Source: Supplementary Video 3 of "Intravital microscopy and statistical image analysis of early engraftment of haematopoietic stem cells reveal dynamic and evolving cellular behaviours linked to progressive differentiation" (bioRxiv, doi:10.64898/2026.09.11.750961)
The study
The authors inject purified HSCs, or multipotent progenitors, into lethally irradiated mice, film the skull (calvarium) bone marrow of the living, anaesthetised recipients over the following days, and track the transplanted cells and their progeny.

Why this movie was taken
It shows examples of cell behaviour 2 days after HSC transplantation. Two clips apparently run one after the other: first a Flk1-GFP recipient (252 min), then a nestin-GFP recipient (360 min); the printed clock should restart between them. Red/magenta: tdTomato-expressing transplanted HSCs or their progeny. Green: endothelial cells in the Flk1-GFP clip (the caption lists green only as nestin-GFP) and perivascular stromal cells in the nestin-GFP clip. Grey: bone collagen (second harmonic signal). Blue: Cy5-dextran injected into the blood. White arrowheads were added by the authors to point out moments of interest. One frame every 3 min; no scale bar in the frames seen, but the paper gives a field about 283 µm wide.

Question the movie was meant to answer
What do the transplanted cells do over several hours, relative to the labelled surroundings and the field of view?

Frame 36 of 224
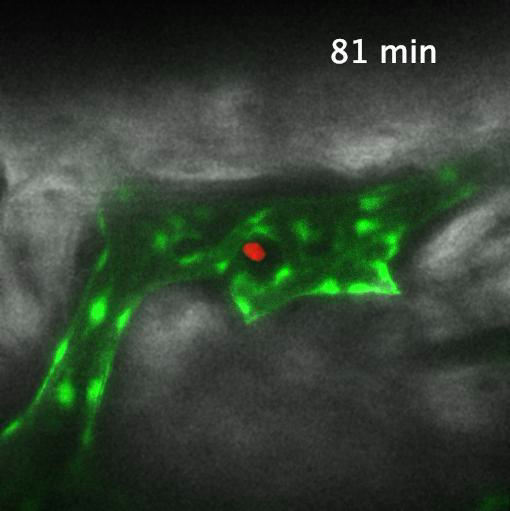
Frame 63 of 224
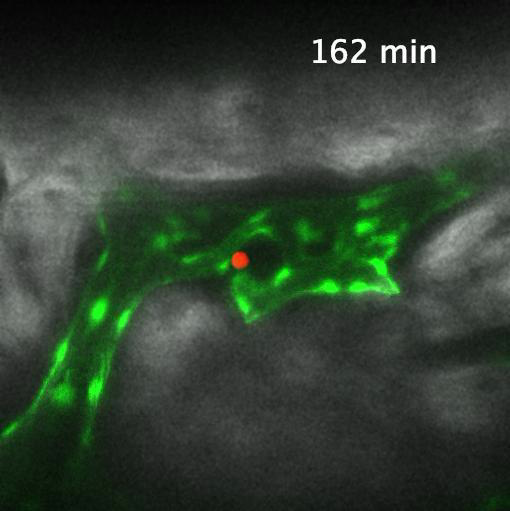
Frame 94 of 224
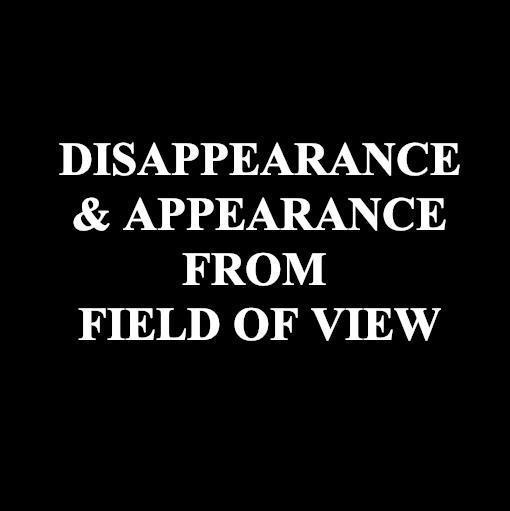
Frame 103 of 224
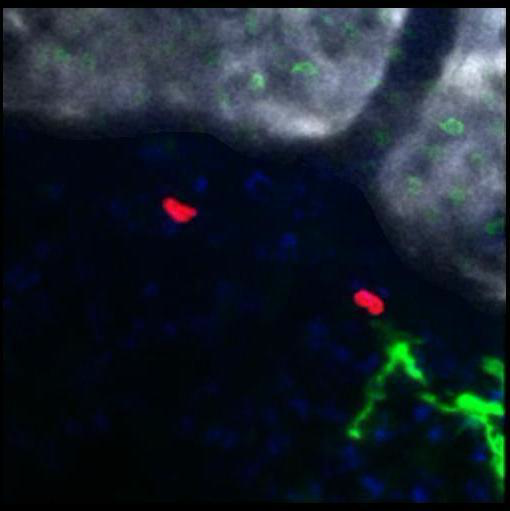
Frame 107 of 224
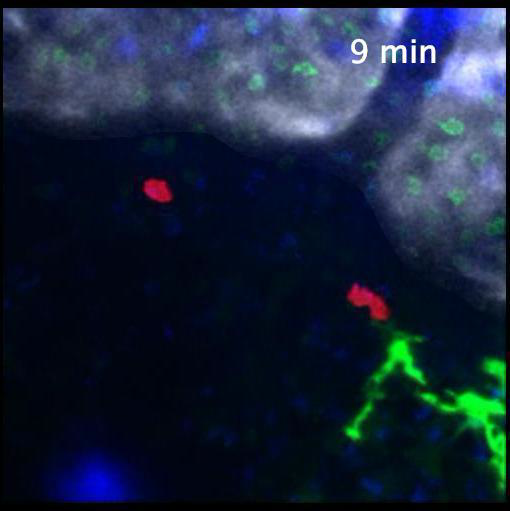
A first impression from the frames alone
Presumed intravasation could be one fast-moving cell or two different cells. Frames show: at 219 min (frame 82) a compact donor cell sits at its usual contact, smaller than at 162 min. At 222 min that site is empty, and a larger-looking cell with strong tdTomato/Flk1-GFP overlap lies about 26 µm away. Both are gone at 246 min. Established knowledge: haematopoietic cells can cross the sinusoid wall in both directions. Inference: one cell may have crossed into the vessel and been carried along it. Alternatively, the first cell may have left while a circulating cell briefly arrested on the wall, so the event could include arrival from blood as well as departure. The change in size and overlap in one interval leaves the two-cell reading open. The authors title it intravasation, but neither a lumen nor a crossing is visible.

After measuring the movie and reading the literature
Looped vessel footage undercuts a claimed vessel entry
In the one clip labelled as a transplanted blood-forming cell entering a vessel, all 78 moving frames reuse just 12 background pictures of vessel and bone, so the picture cannot show where the vessel was when the cell jumped, and one cell, two cells or a shift of the field all remain possible.

The decisive tests cannot be run: without raw 3D stacks, vessel entry, cell identity and tissue position at 222 min are untested, and this is one event in one clip.

A transplanted HSC or descendant lingers beside a round, unlabelled gap in a Flk1-GFP vessel network. Between 219 and 222 min its site empties and a red cell appears 25.9 µm away on the gap's upper rim; then no red remains. The authors call this intravasation. The first reader asked whether it might be two cells.

The red discontinuity is real in the displayed movie: the clip's largest step and largest area change, 1.77-fold. It is not unprecedented, since a cell in clip 2 moved about 18 µm in one interval.

Most other cues come from how the clip was assembled. Frames 84-90 copy frame 83 while the clock advances, so the second position is one time point and the cell is absent about 3 min later. More seriously, all 78 non-frozen frames use only 12 distinct vessel/bone backgrounds, while the red cells are not replayed. The other four clips show no such copies (0 of 122, 111, 35 and 172 frames). Frame 83 is drawn on frame 15's background. The reuse would hide tissue movement at the decisive moment, adding a field or focus shift to the rivals.

The "overlap" is background green: 119 with the cell, 118 one frame earlier. It says nothing about entry or identity.

Brightness does not settle it. Integrated red at the new site matches the old cell, as one cell would give. It could also reflect per-frame scaling, since the main cell reads dimmer in the five frames when a second object is visible. But clip 2 is clearly not scaled that way, so scaling here is a possibility, not a result.

Two facts keep the two-cell reading open: the second red object, about 22 µm from the later site at 0-12 min, and a one-frame dropout at frame 70, which shows that absence need not mean departure.

My weighting, a judgement: vessel entry 30%, one cell moving elsewhere 20%, two cells 30%, field or registration shift 20%. Crossing in both directions was reported earlier in the same reporter, so no new biology is claimed. The original green and red stacks at 216-228 min would settle most of it. Why the background was reused is unknown; the paper's tracks and figures may rest on intact raw data.

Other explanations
TWO CELLS (about 30%). For: a second red object was in the field at 0-12 min (1 object, 5 frames); step and area change are outliers. Against: it was last seen about 3.5 h earlier, departure and arrival must coincide, and the brightness match fits one cell if scaling is absent. Test needed: raw 3D track or cell-specific labels; cannot be run. Arrival from blood is only one version; arrival from another depth is equally allowed.

FIELD, FOCUS OR REGISTRATION SHIFT (about 20%). For: reused backgrounds would hide tissue movement; a jump followed by loss of all red fits; the cell dropped out once before (frame 70). Against: stacks were registered and red positions were otherwise smooth. Test needed: original green/grey at 219-225 min; cannot be run.

OVERLAP AS A SIGN OF CONTACT OR ENTRY. Not supported: the green is unchanged by the cell and belongs to a reused picture.

CODEC REPEATS. Unlikely: none at lag 10 or more in clip 2 of the same file (0 of 122), and red in clip 1 is not repeated.

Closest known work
Nearest opened: PMC5766835. Same: intravital calvarium imaging in Flk1-GFP mice, with examples and counts of marrow cells entering and leaving vessels. Differs: Cy5-dextran is in the legend; cells are healthy mTomato+ haematopoietic cells in control and leukaemic mice, not HSC progeny 2 days after transplant.
PMC9346000 (opened in part). Same: tdTomato HSC-marked cells moving inside vessels and attaching. Differs: neonatal, endogenous, vessel dye used.
PMC4325232 and PMC4649139: abstracts only; HSC trafficking in both directions across vessel walls, and reduced motility of transplanted HSCs.
Left as new: no new biology. What remains is a fact about this one clip, that its vessel/bone background is reused, which I did not find in print in six searches.

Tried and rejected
Overlap as a new feature at 222 min: rejected. Dwell of 21-24 min at the second site: rejected, frozen frames. Sub-threshold red in frames 70 and 91-93: only specks that recur elsewhere. Replay of red: none found. Replay in the other four clips: none. Integrated red as proof of one cell: not accepted, because scaling is possible and frame 82 is clipped; scaling is itself unproven and clip 2 speaks against it there. "No other movie has such steps": withdrawn, because clip 2 has a step of about 17.7 µm.

